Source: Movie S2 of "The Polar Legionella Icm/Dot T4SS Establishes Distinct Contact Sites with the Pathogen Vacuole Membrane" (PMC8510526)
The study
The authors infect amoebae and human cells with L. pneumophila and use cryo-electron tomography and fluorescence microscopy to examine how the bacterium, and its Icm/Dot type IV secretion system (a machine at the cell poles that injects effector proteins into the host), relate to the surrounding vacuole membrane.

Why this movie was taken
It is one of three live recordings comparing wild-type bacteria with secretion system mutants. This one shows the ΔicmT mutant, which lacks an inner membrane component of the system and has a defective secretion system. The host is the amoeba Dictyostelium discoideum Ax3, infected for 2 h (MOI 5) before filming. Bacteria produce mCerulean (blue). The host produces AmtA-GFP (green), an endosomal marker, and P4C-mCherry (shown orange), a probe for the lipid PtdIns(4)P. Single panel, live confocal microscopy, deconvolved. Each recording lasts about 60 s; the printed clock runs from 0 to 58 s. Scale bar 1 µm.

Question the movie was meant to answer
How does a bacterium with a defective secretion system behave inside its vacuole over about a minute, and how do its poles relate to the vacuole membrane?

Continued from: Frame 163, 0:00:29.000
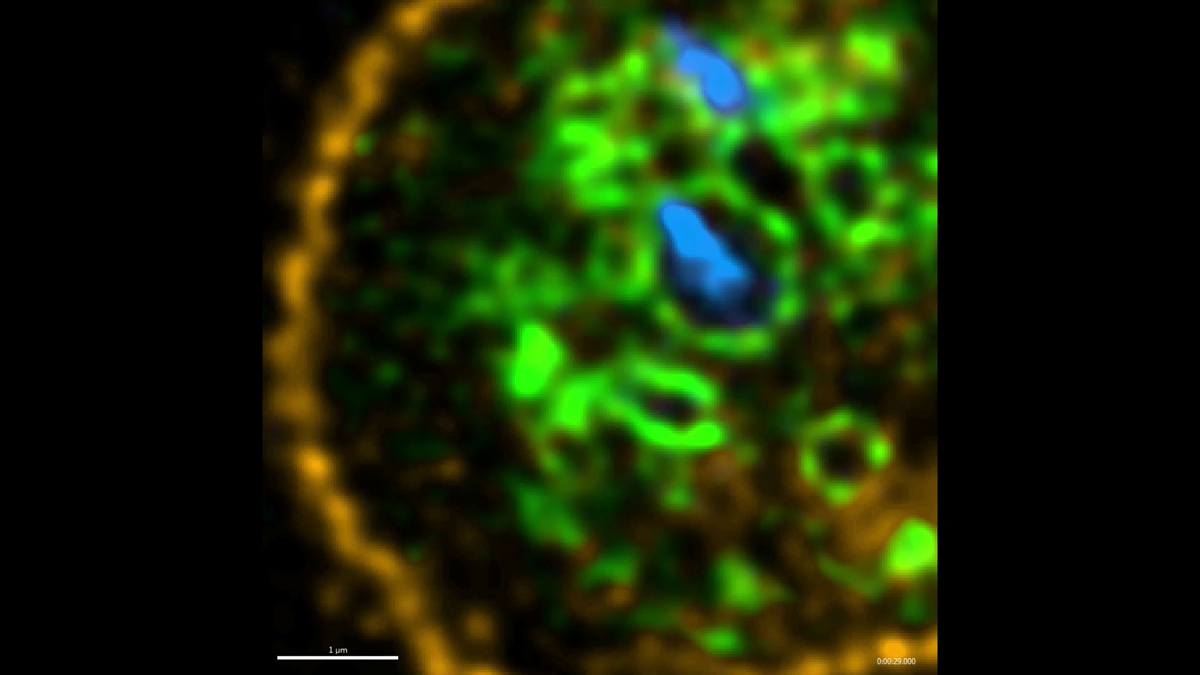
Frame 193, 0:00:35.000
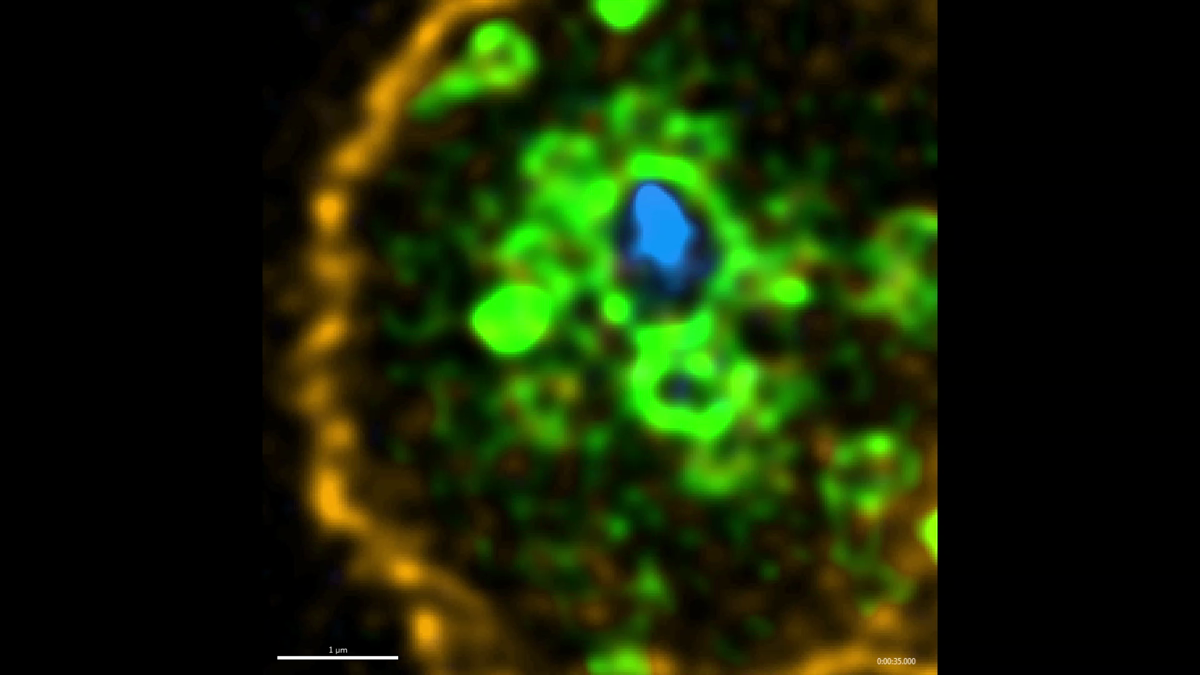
The ΔicmT bacterium tips further out of section and turns one way then back inside a roomy vacuole, as expected for weakly constrained motion. The mCerulean rod shows about 1.1 µm at 31 s, with one pole against the AmtA-GFP membrane, then shortens to a compact 0.5 µm end by 34 s. Its axis swings about 30° one way by 33 s, then roughly 50° back by 35 s, though the foreshortened end makes these angles approximate. The bright end stays near the wall but next to different stretches of it, which argues against a fixed attachment; the other pole is out of focus.

At 31-33 s the vacuole is a nearly complete AmtA ring about 1.3 µm across without a P4C coat, the clearest sign so far that PtdIns(4)P is not enriched. It then looks narrower, through deformation or a section nearer its cap.

At 31 s a bright AmtA body joins the neighbouring endosome through a short neck; by 32 s it lies apart, round and smooth. It may have pinched off, or the neck may have left the section. The endosome abuts the vacuole by 35 s, with separate lumens, so docking is possible but fusion is unproven. The second bacterium sits in an AmtA cup at 32-33 s, then leaves the section.

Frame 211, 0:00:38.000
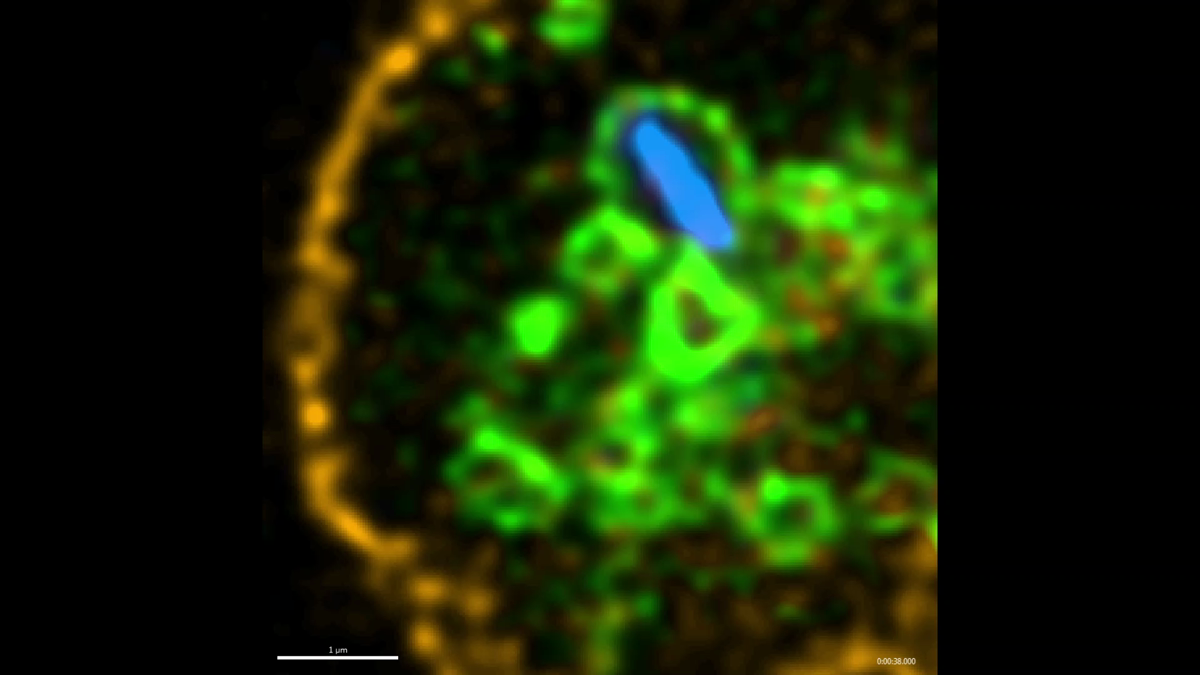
The ΔicmT bacterium keeps shifting depth inside a roomy vacuole that the host has been carrying along its edge: the vacuole's centre has travelled about 3 µm between 3 and 37 s, near 0.09 µm per second, while the neighbouring plasma membrane shifts much less. Cytoskeletal transport or cytoplasmic flow could do this; the labels do not tell which.

Its mCerulean lengthens from a compact end to about 1.5 µm by 36 s as the rod levels out, fades along its whole length at 37 s, then returns as a sharp rod about 1.3 µm long at 38 s. AmtA-GFP stays crisp at 37 s, outlining a nearly complete oval of about 1.2 by 1.6 µm. The rod has therefore probably moved away from this level of its vacuole, although a small focus shift could contribute. Its axis turns about 20° from 36 to 38 s.

One pole sits close under tapered membrane at 36 s but is separated from the domed wall by 38 s, arguing against a lasting tether there. The opposite pole then meets the tip of the neighbouring AmtA-rich endosome, which has become pointed toward it. This could be docking or chance crowding: the vacuole wall between them is unresolved, and fusion is not shown. P4C still forms no continuous coat.

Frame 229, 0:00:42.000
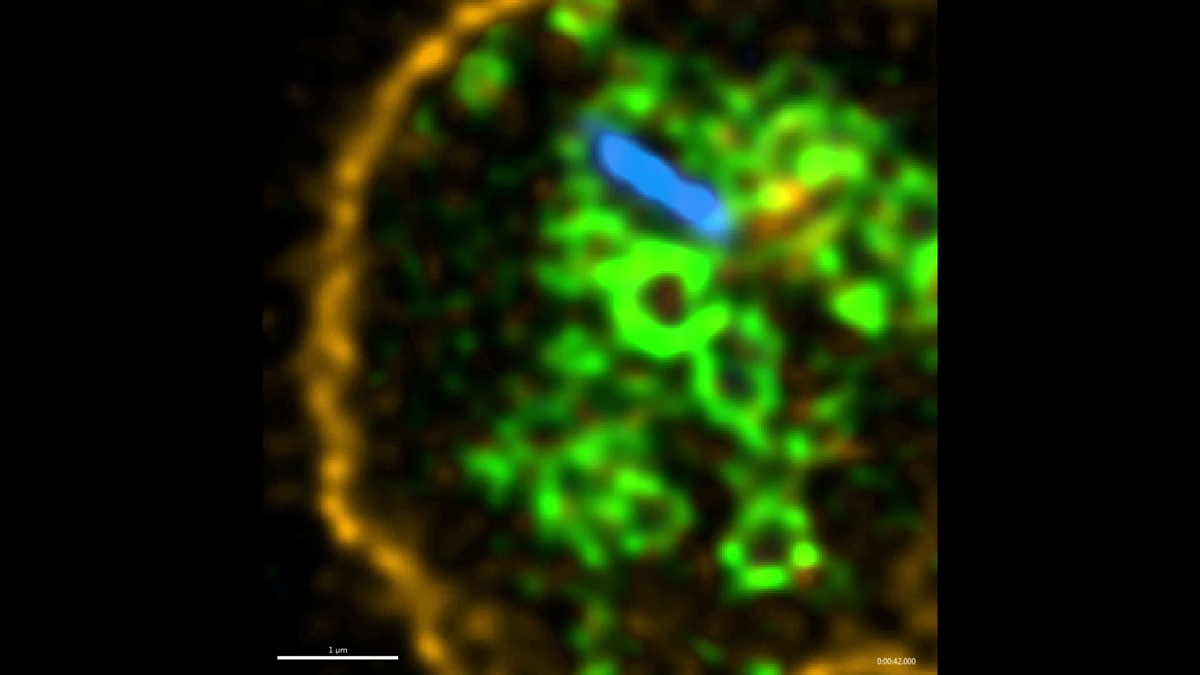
The ΔicmT bacterium reorients mildly and then almost pauses, staying mostly level in section. Its long axis turns about 20° by 41 s and then holds its angle. Between 38 and 42 s, the pole nearest the AmtA-rich endosome ends within about 0.2 µm of where it began, while the other shifts about 0.4 µm. However, the first pole reaches farther out at 41 s before returning, so this is not a firm anchor. The mid-rod dip in mCerulean at 41 s largely disappears, giving no sign of division.

The domed AmtA-GFP wall loses its clear outline by 39 s, leaving patches. Surrounding endosomes change too, so host movement or a depth shift is likelier than vacuole breakdown, and polar contact cannot be judged.

An endosome, probably the same neighbour, is a rounded ring by 41 s and reaches toward another endosome at 42 s. Their lumens stay distinct, and no fusion with the vacuole is seen. A local P4C-rich patch lies near the pole at 41-42 s, possibly host vesicles, but it does not surround the bacterium.

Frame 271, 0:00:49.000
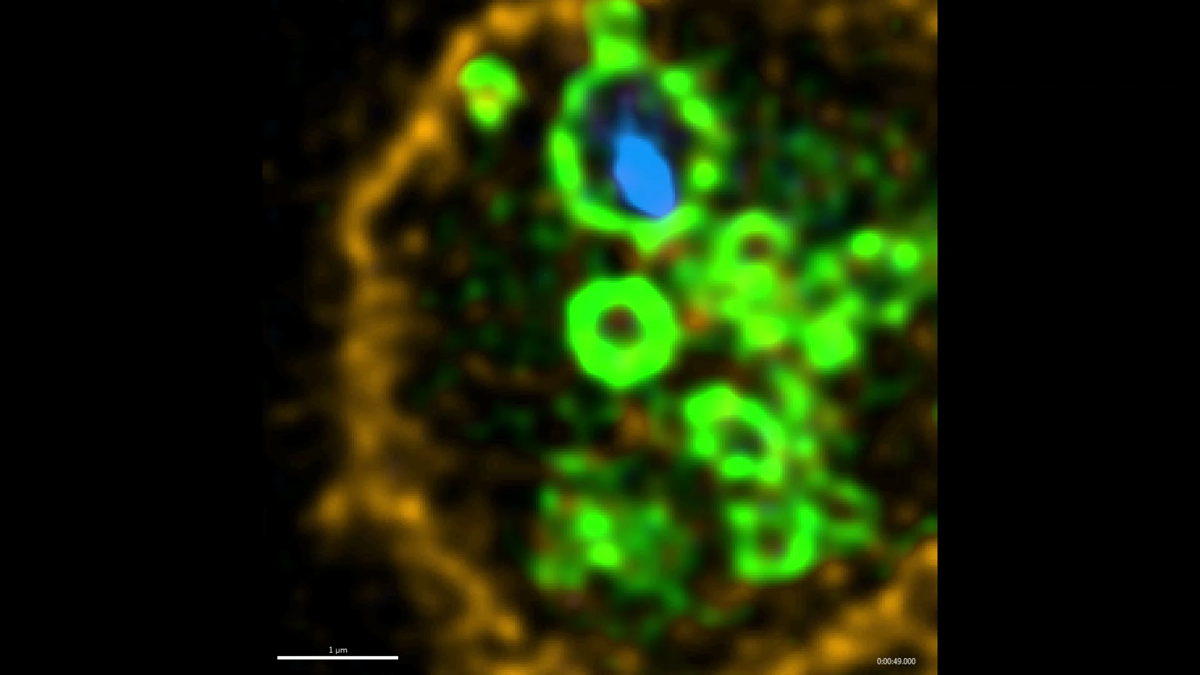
The ΔicmT bacterium rocks and tips inside an intact, roomy vacuole, with one pole staying near the wall while the other moves more freely. Its axis turns back about 25° by 44 s, recovers slightly by 46 s, and swings about 25° again by 47 s before returning roughly halfway by 49 s. Its bright mCerulean length falls from about 1.3 to 0.7 µm at 47 s, and haze extends into the lumen, while AmtA-GFP traces a nearly complete oval of about 1.2 by 1.5 µm. With the wall still in section, tipping explains this better than a focus change. The outline, which returns by 43 s, also supports a depth shift at 39-42 s.

The bright pole shifts along the wall between 46 and 47 s. This argues against a fixed anchor, but not against loose contact or attachment to mobile membrane. The wall beside this pole is pointed at 49 s, perhaps from local contact or an apposed vesicle.

Another endosome meets the vacuole near the opposite end by 49 s, while the thick-walled ring lies apart. Docking is possible; fusion is not shown. P4C still forms no coat.

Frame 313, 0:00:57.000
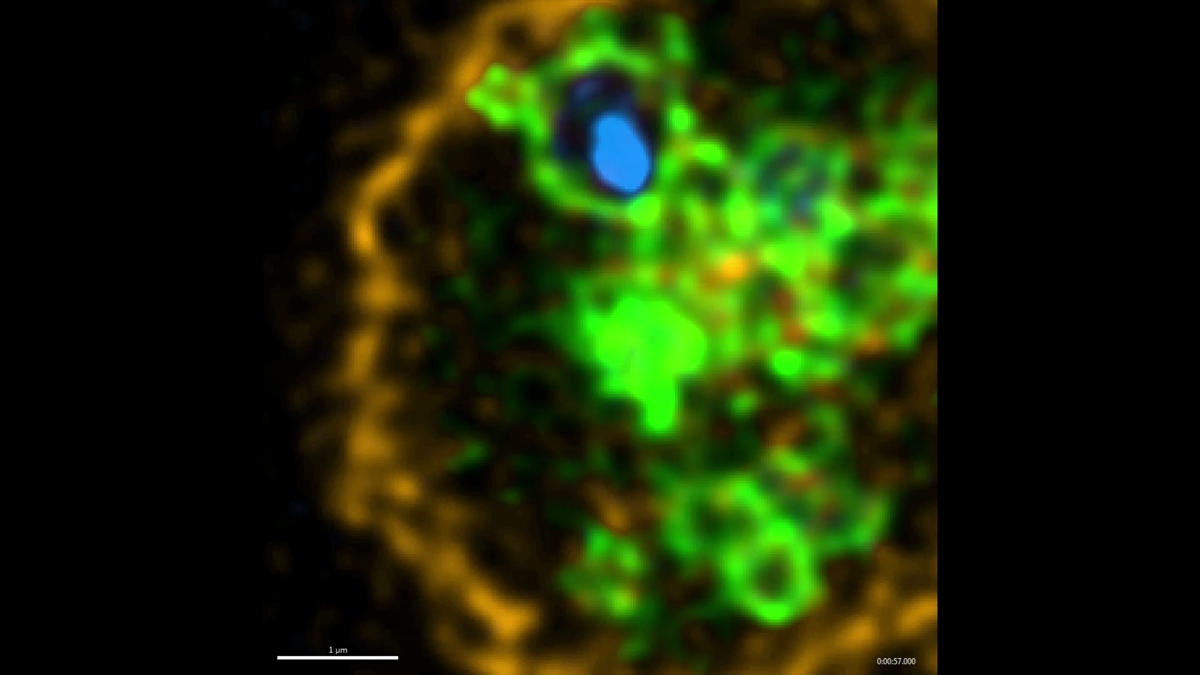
The ΔicmT bacterium enters its quietest spell, staying tilted with one pole by the same end of its vacuole. Its axis turns by less than about 10° between 49 and 57 s, and its bright mCerulean end lengthens from about 0.9 to 1.1 µm by 55 s, then shortens to about 0.7 µm at 57 s, with haze reaching across the lumen. This pole overlaps or abuts the AmtA-GFP wall throughout, and rod and vacuole both shift about 0.3 µm toward the plasma membrane, so the vacuole is probably carrying the bacterium. The vacuole keeps nearly the same size, about 1.2 by 1.4 µm, so a tighter space does not explain the pause; transient adhesion of the pole, or simply less host movement, could. After the earlier large turns, the mutant seems intermittently mobile rather than constantly free.

A small endosome meets the vacuole flank by 57 s; docking is possible. The thick-walled endosome's lumen becomes three-lobed at 55 s, then disappears in a bright mass with a projection, perhaps through tubulation, clustering or a grazing section. Faint mCerulean among crowded endosomes from 53 s is probably the second bacterium. P4C still forms no vacuole coat.

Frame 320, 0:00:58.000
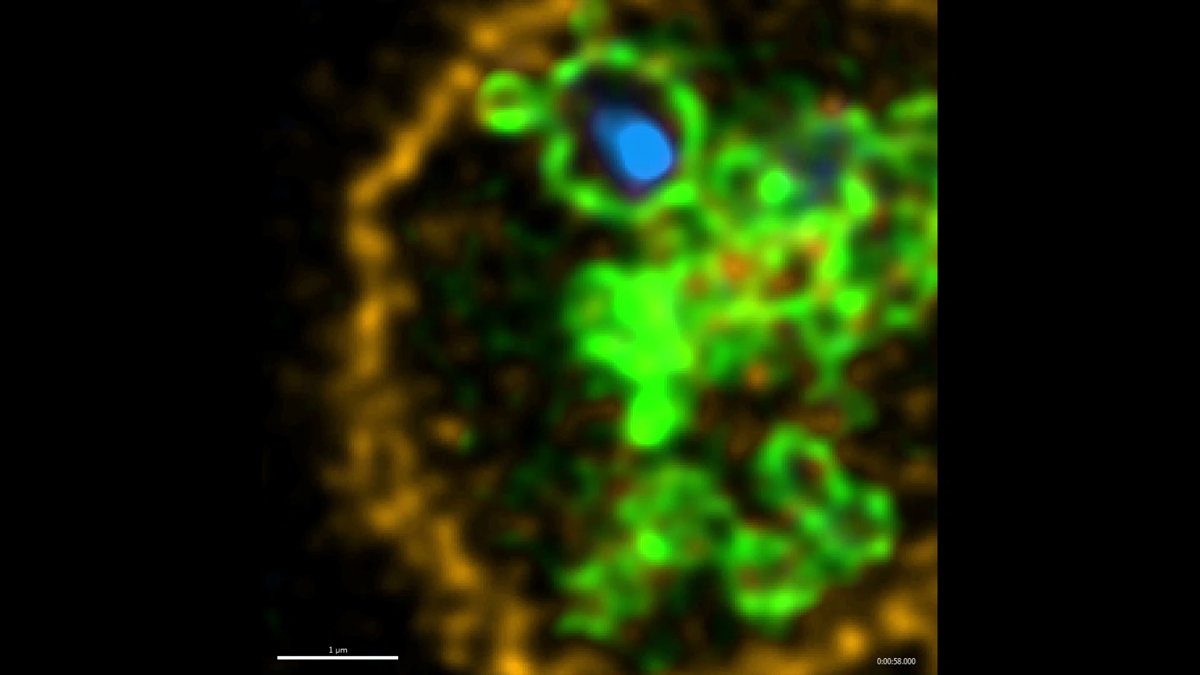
The ΔicmT bacterium moves again after its quiet spell, supporting intermittent mobility. Its axis turns roughly 25° in a second, while its bright mCerulean end stays about 0.7 µm long with haze trailing into the lumen, so it remains tilted and swings rather than tipping much further. The visible pole shifts about 0.3 µm, and a thin gap now separates much of it from the AmtA-GFP wall, near a thickened patch. The vacuole keeps its size, about 1.2 by 1.4 µm, so the pole has probably come away from the wall. This favours transient contact or confinement over firm tethering, although the vacuole also shifts slightly and may share the movement.

The small endosome on the vacuole flank rounds into a ring with its own lumen, showing apposition without fusion. The bright AmtA mass keeps its projection, which now ends in a bulb behind a narrower neck; tubulation is plausible, but no scission is seen. The vacuole ends AmtA-positive without a P4C coat. Over the minute, the mutant repeatedly reorients in a roomy compartment with no demonstrably fixed pole, but this recording alone cannot show that the secretion defect is the cause.

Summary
After phagocytosis, wild-type *Legionella* uses its polar Icm/Dot system to inject effectors that remodel its vacuole and enrich it in PtdIns(4)P. The ΔicmT mutant lacks effective secretion, and in other work its vacuole meets PtdIns(4)P vesicles without accumulating the lipid [PMC6299486]. Here its vacuole stays AmtA-positive and roomy, about 1.2 by 1.4 µm, without a continuous P4C coat where its wall is well in section (31-33 and 58 s), although PtdIns(4)P marks the plasma membrane.

The bacterium turns about 295° in one direction over the first 18 s, slowly or by up to about 40° in a second. It reverses by about 20° at 19 s, mainly tips out of the section (19-24 s), and is almost lost at 26 s, probably through host movement or focus drift. Back by 27 s, it turns both ways, levels by 36-38 s, rocks at 42-49 s, stays quiet until 57 s, then turns about 25° by 58 s. Meanwhile the vacuole travels about 3 µm along the host cell edge by 37 s, then slows. Thermal motion may explain the rocking, but the long one-way turn suggests a sustained push. Endosomes repeatedly abut the vacuole, but no fusion is seen.

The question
The movie answers partly. It clearly shows the mutant repeatedly reorienting within its vacuole: compare 0, 9, 14 and 18 s, then 42 and 47 s. No pole shows lasting attachment. One pole lies under membrane at 36 s but is separated from it by 38 s; another moves along the wall at 46-47 s, and a gap surrounds much of the visible pole at 58 s. However, a pole stays by the wall through 49-57 s, so transient contact remains possible. One optical section often misses a pole or the wall (26 s), and cannot resolve molecular tethers.

In the study's companion wild-type recording the vacuole carries P4C about as bright as the plasma membrane and almost no AmtA; this mutant's wall reaches only about a quarter of the plasma membrane level. The wild-type rod also turns, through about 120°, but typically by 3-4° per frame against about 9° here and 8° in ΔicmK, with both ends often near the wall. With one cell each, this fits looser poles without secretion but cannot prove it.

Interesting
1. Mobility is intermittent and at first directional: every step to 18 s turns the same way, and the 49-57 s pause comes without the vacuole shrinking. Host flow, shared rotation of the vacuole, the bacterium's own movement or transient adhesion could explain this. Confidence is good for the pattern, low for the cause. Fast volumetric tracking of rod and vacuole, with cytoskeletal inhibitors and killed bacteria, would help.

2. The vacuole moves about 0.09 µm per second until 37 s. In other work wild-type vacuoles move along microtubules at about 0.04 µm per second, and loss of the secreted effector LegG1 slows them [PMC3777869], so a mutant without secretion moving this far is unexpected, though host shape change may add to it. Confidence is moderate. Labelled microtubules would test it.

3. Endosomes abut the vacuole yet keep distinct lumens (35, 57-58 s). This may be docking without fusion, or crowding. Loading endosomes with fluorescent dextran would test for content transfer, including brief partial fusion.

4. AmtA-rich endosomes change shape: a body joined by a neck at 31 s is separate at 32 s, and a thick-walled ring becomes three-lobed at 55 s and a mass with a necked bulb at 58 s. This could be tubulation and scission, clustering or changing section. Confidence is low. Volumetric imaging with WASH or retromer markers could distinguish these.

